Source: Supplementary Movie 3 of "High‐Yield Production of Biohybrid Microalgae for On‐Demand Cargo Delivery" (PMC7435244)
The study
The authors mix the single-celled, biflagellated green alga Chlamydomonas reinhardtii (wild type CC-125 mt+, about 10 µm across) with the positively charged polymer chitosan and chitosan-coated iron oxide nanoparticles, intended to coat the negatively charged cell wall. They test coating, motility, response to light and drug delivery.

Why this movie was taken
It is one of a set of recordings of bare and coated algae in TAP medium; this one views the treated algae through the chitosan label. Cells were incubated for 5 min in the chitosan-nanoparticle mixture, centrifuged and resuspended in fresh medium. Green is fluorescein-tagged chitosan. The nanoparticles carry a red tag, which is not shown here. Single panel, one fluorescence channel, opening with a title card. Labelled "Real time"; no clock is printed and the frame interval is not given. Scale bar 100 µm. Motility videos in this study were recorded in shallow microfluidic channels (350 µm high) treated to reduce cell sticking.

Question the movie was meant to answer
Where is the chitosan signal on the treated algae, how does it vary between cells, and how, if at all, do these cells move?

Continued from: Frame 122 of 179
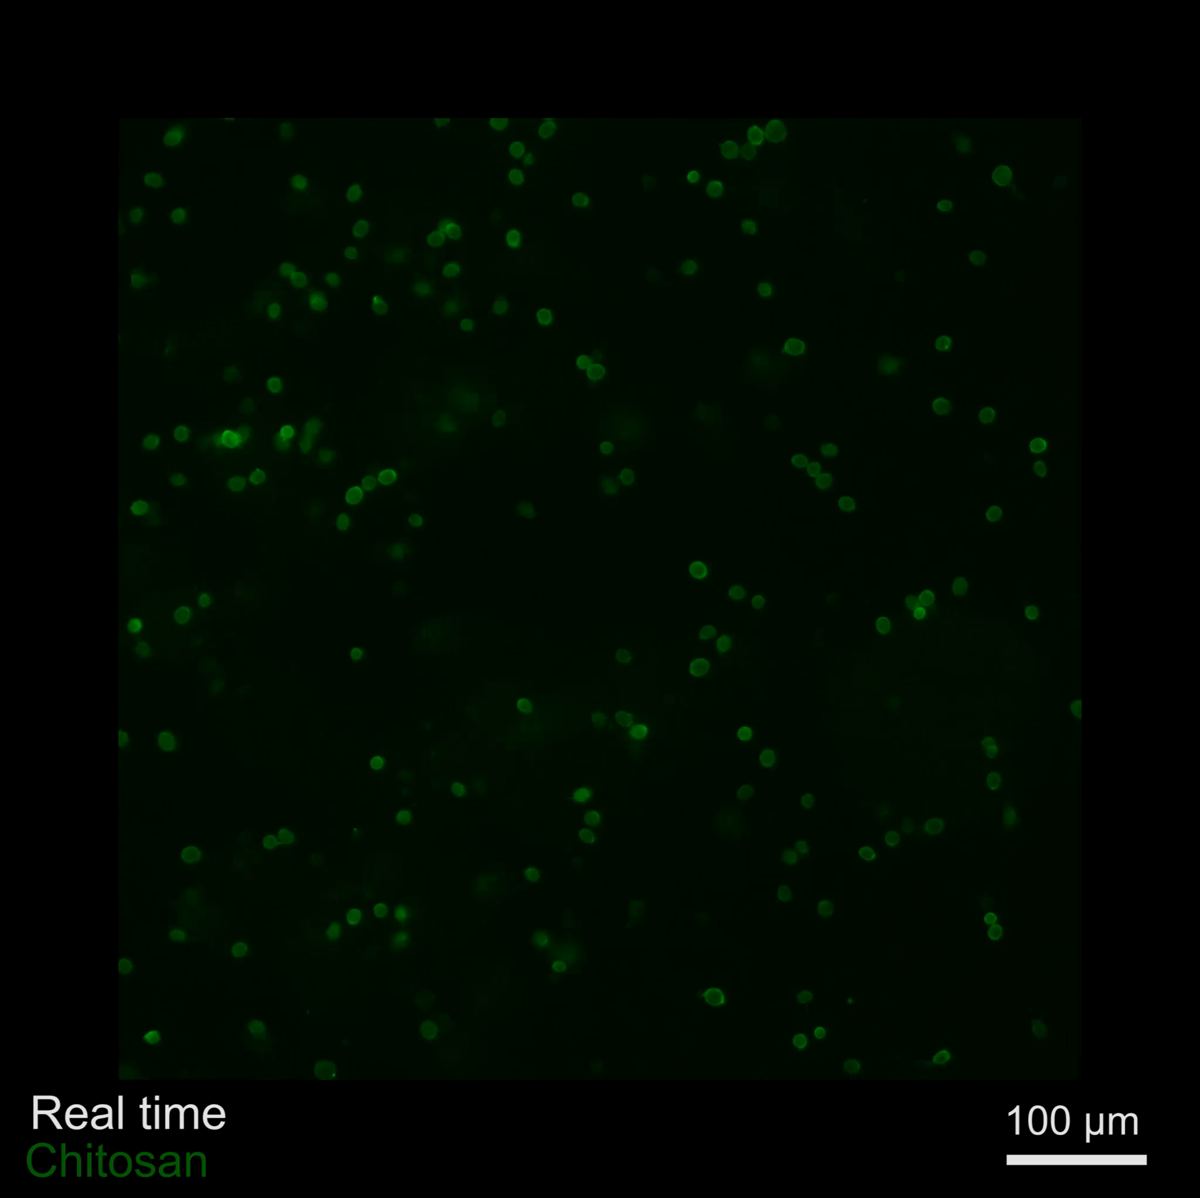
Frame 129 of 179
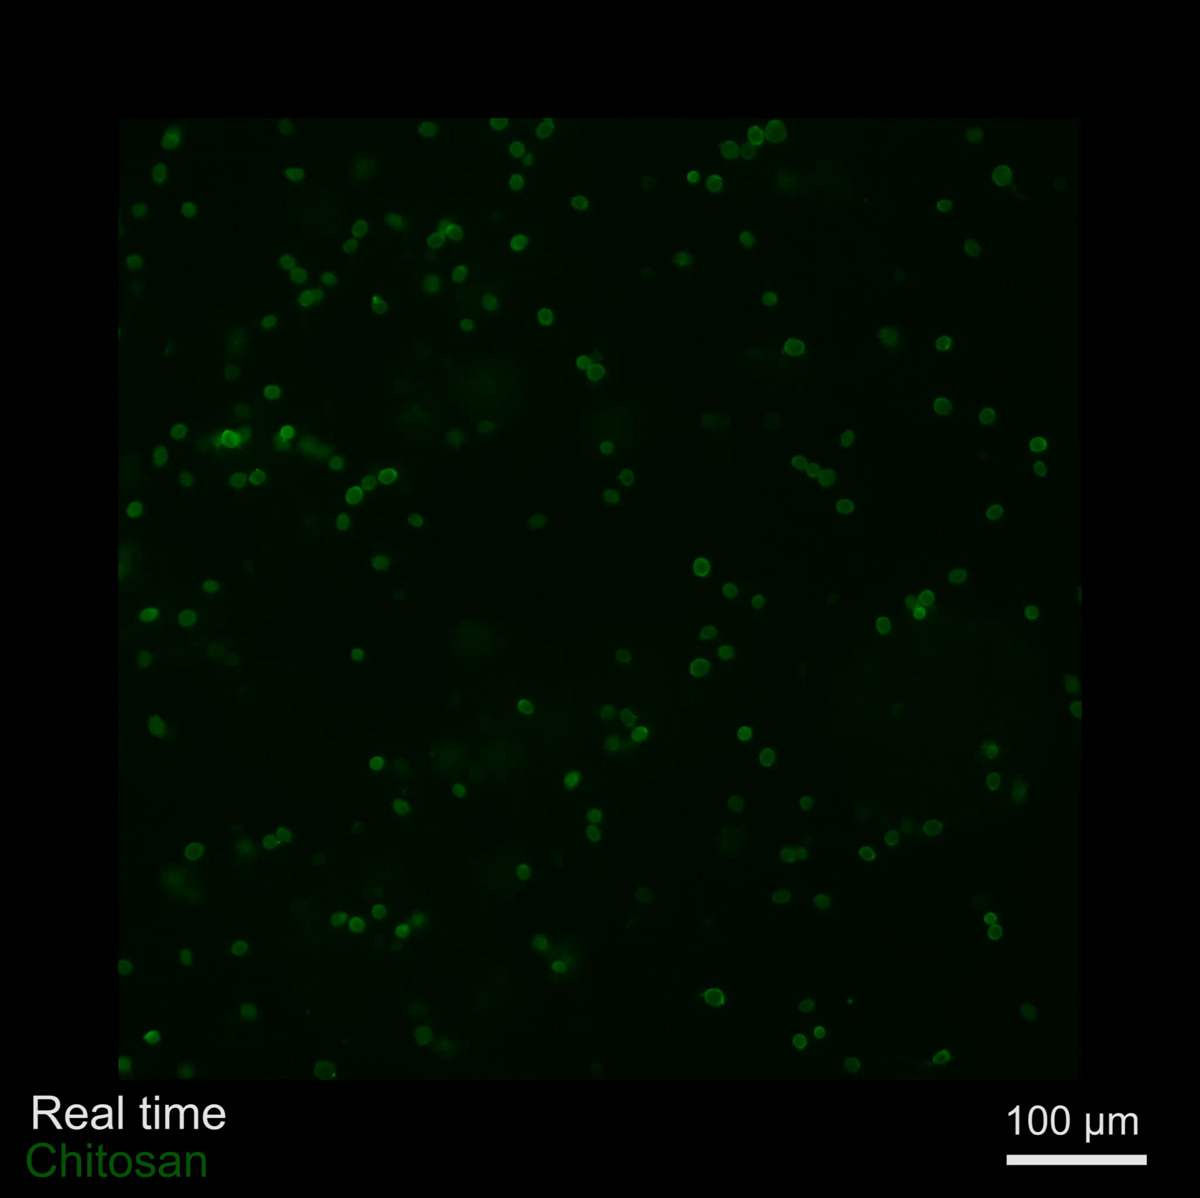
The coated algae keep swimming and reorienting one by one, with clear movers covering about 12-25 µm. In the lower left, one cell travels about 18 µm while its long axis turns by roughly a quarter turn. Below centre, an oval cell bends its path as it moves about 12 µm off from the stacked pair beneath it, its long axis turning with its heading. This is a tight curve of under 10 µm radius, as expected if its flagella pull unequally, so it need not be avoiding its neighbours. Unlike steering among close cells points to self-driven flagella, still unseen.

Contacts range from loose to persistent. Near the bottom left, one cell swings around a rimmed neighbour while closing in; a chitosan tether or close circling would both fit. Right of centre, two neighbours widen from about 14 to 19 µm apart, so they were not bound. The bright cluster holds. A blurred cell left of centre sharpens as it enters focus.

All cells are unchanged in the final step, a repeated frame rather than flagella stopping together.

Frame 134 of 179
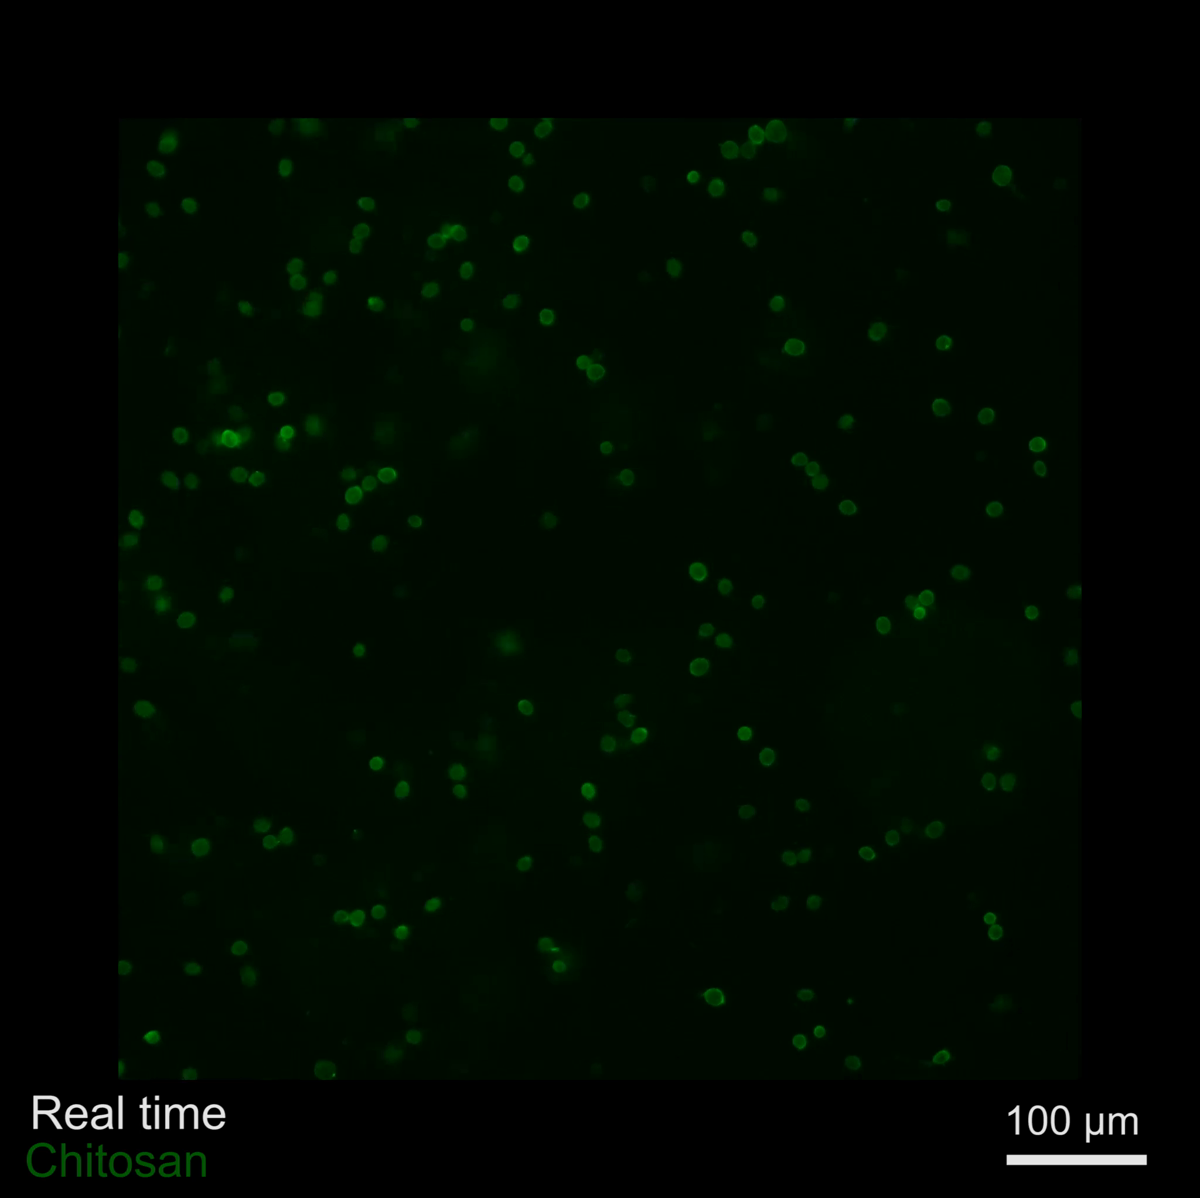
The coated algae keep swimming on separate courses, many of them crossing depth as well as the plane. In the lower left, a diffuse chitosan haze travels about 30 µm and condenses into one compact cell. Left of centre, another sharpens over roughly 23 µm, and a blur at the left edge resolves into two cells that part. The label sharpens because cells enter focus, not because they gain polymer.

Below centre, the oval cell curves back about 15 µm toward the top of the stacked pair, its long axis turning by roughly a quarter turn. It is returning along the same loop of about 9 µm radius, so its own circular swimming explains the approach without any attraction by chitosan.

Other contacts go both ways. In the lower left, one cell leaves its still neighbour, widening from about 13 to 30 µm apart. In the upper left, a cell closes on a row of three that holds its place. Whether it binds is unknown. Right of centre, another row of three bends as its end cell shifts about 5 µm, so any link there is flexible or the cells merely touch.

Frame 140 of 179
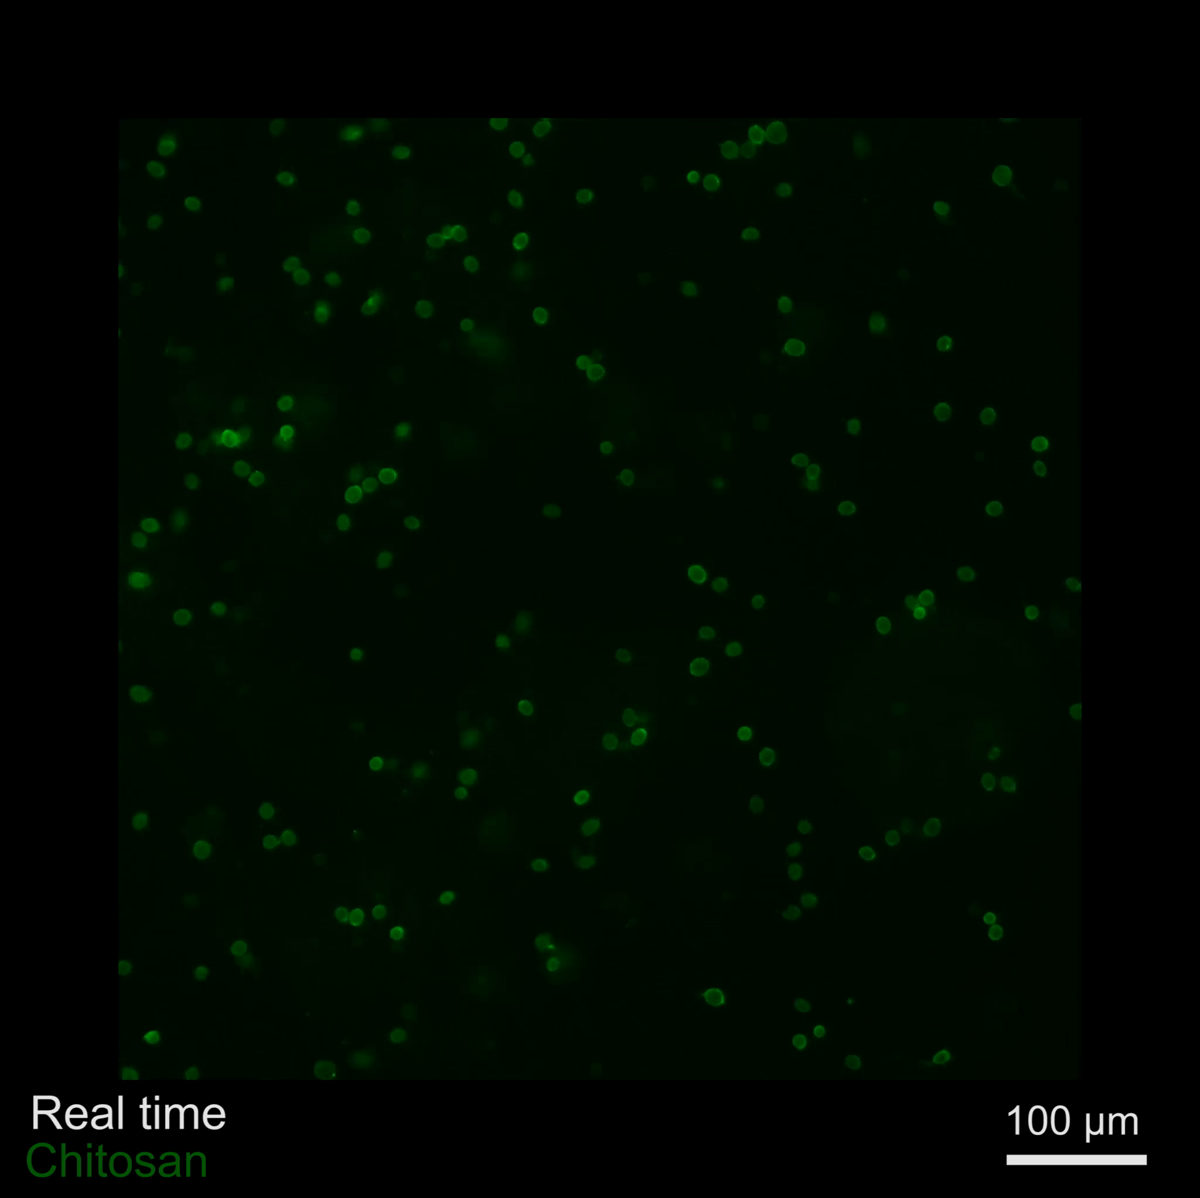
The coated algae keep swimming independently through the channel's depth. In the upper left, one cell swims about 28 µm away from a neighbour that barely moves, blurring as it goes, so that pair was not bound. Left of centre, a single chitosan haze resolves into one compact and one blurred cell about 20 µm apart. The reverse happens near the left edge, where two cells converge in projection and their labels add into one brighter body. Brightness alone therefore cannot rank chitosan loading where cells overlap.

Contacts stay labile. Below centre, the stacked pair widens from about 17 to 24 µm between cell centres, while farther right, two touching cells separate and realign. The row of three right of centre bends further without parting, so a flexible link remains possible. The fixed diagonal row holds, and the newcomer stays beside it, which could mean adhesion or just lingering nearby. Rims persist on in-focus swimmers.

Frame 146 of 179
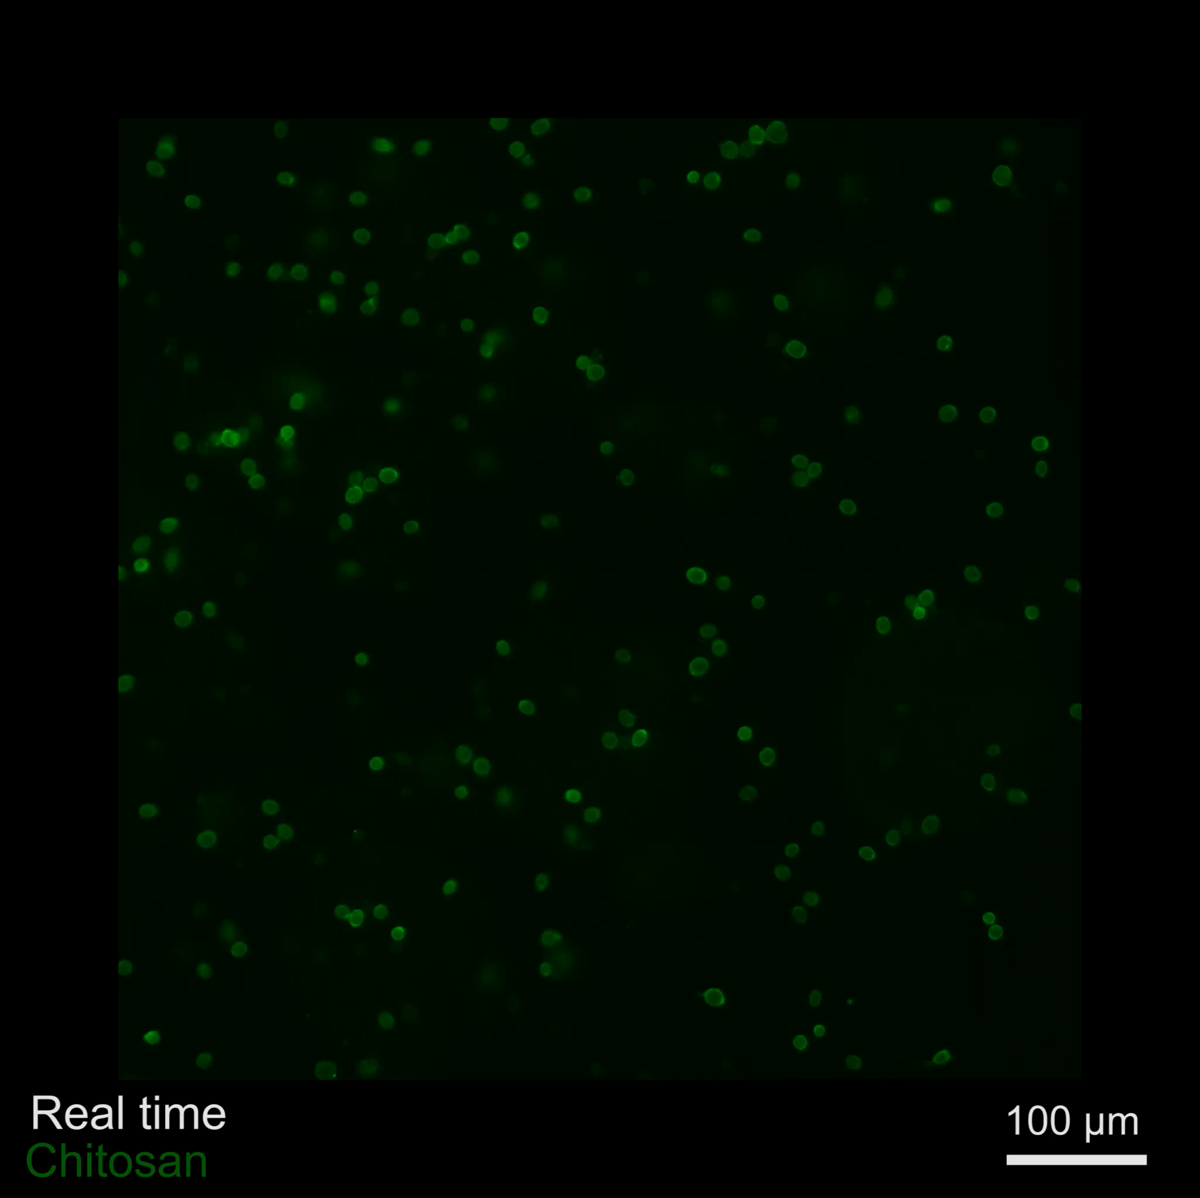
The coated algae keep swimming independently, and the brighter body at the left edge separates again into two cells about 15 µm apart, confirming that it was overlap in depth rather than one heavily loaded alga. Left of centre, one cell travels about 25 µm steadily in one direction and blurs as it leaves the focal plane, as expected of sustained flagellar thrust, while the nearby diagonal row of three and its newcomer stay put. Below centre, by contrast, the oval cell has now gone round its loop of about 9 µm radius more than once since frame 117: it is swimming, but gaining little ground.

Contacts keep forming and loosening. In the upper left, the couple that met around frame 110 opens from about 11 to 16 µm between centres after some 30 frames in contact. If chitosan held them, the bond was weak enough for flagellar thrust to break. In the lower left, one rimmed cell leaves its still neighbour as a blurred cell sharpens and the two draw within about 15 µm. Above and right of centre, the lowest cell of a trio swings roughly 8 µm to its neighbours' other side without leaving; a flexible chitosan tether or close swimming would both fit. The bright cluster holds, and rims persist.

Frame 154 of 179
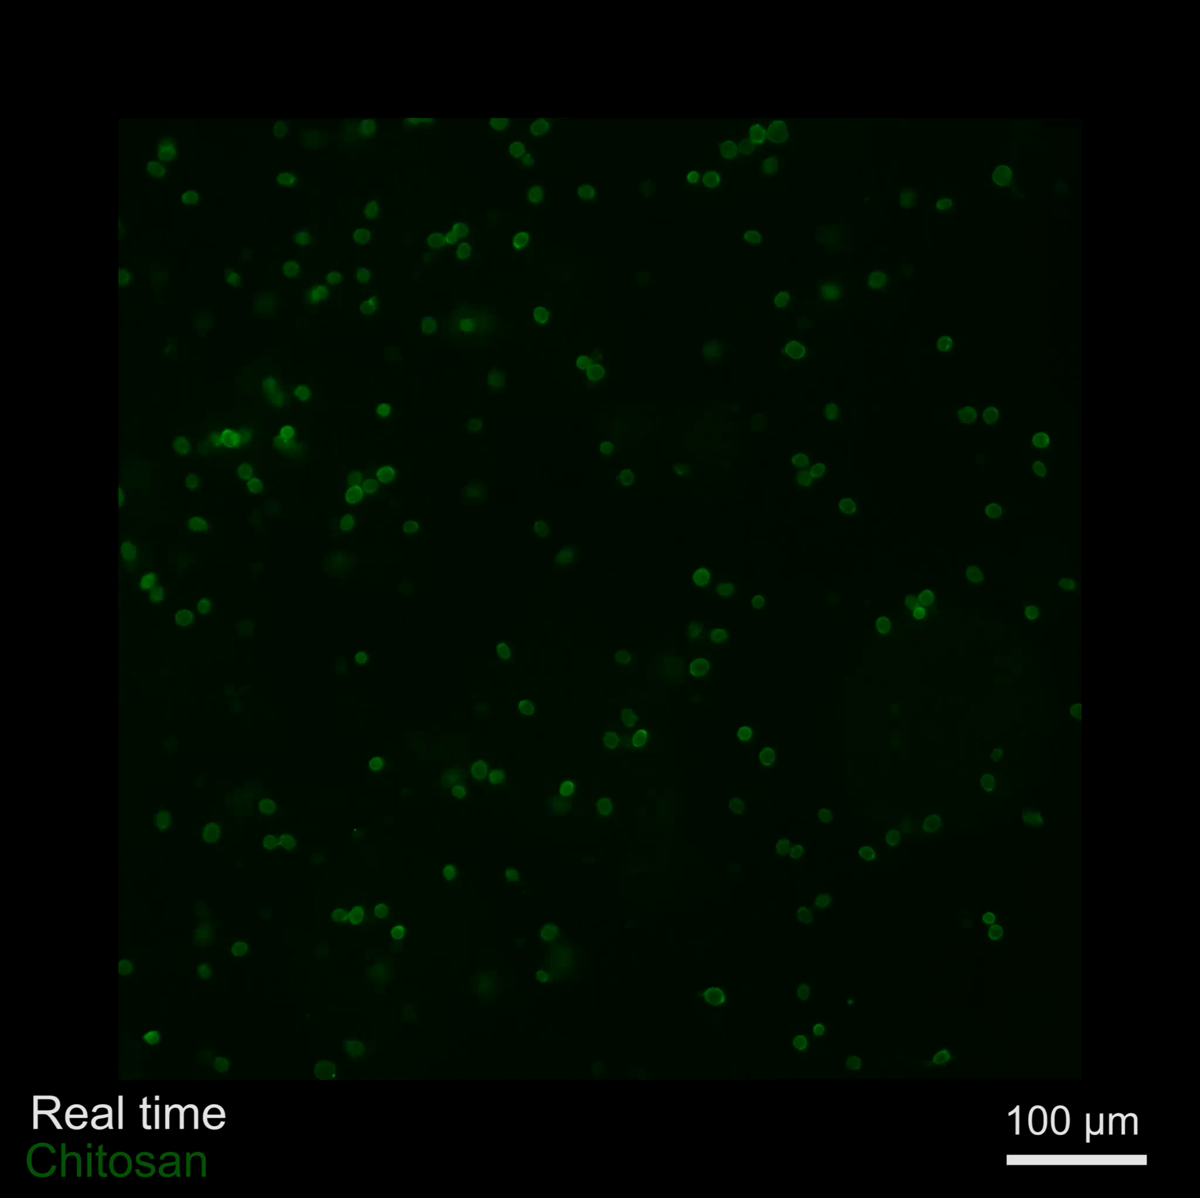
The coated algae keep swimming, and in this interval several approach neighbours rather than leave them. At the left edge, a blurred cell sharpens as it closes from about 22 to 11 µm, centre to centre, on a bright neighbour. Left of centre in the lower half, two separate swimmers close steadily from about 29 to 14 µm and end touching. On the right side, one cell swims about 14 µm toward an almost still partner. Such meetings are expected where self-propelled cells are crowded, and earlier partings make chitosan attraction unnecessary to explain them.

Other contacts loosen or fade in depth. In the upper left, one of the couple that had just opened moves about 24 µm and blurs out of the focal plane, while a rimmed cell farther down covers about 20 µm in a nearly constant direction. A blurred swimmer now overlaps a still cell in projection, again mimicking heavier loading.

In the lower left, one touching cell swings about 30° around a fixed partner, which a flexible tether or close circling could explain. The diagonal row and bright cluster still hold, and in-focus swimmers keep their chitosan rims.

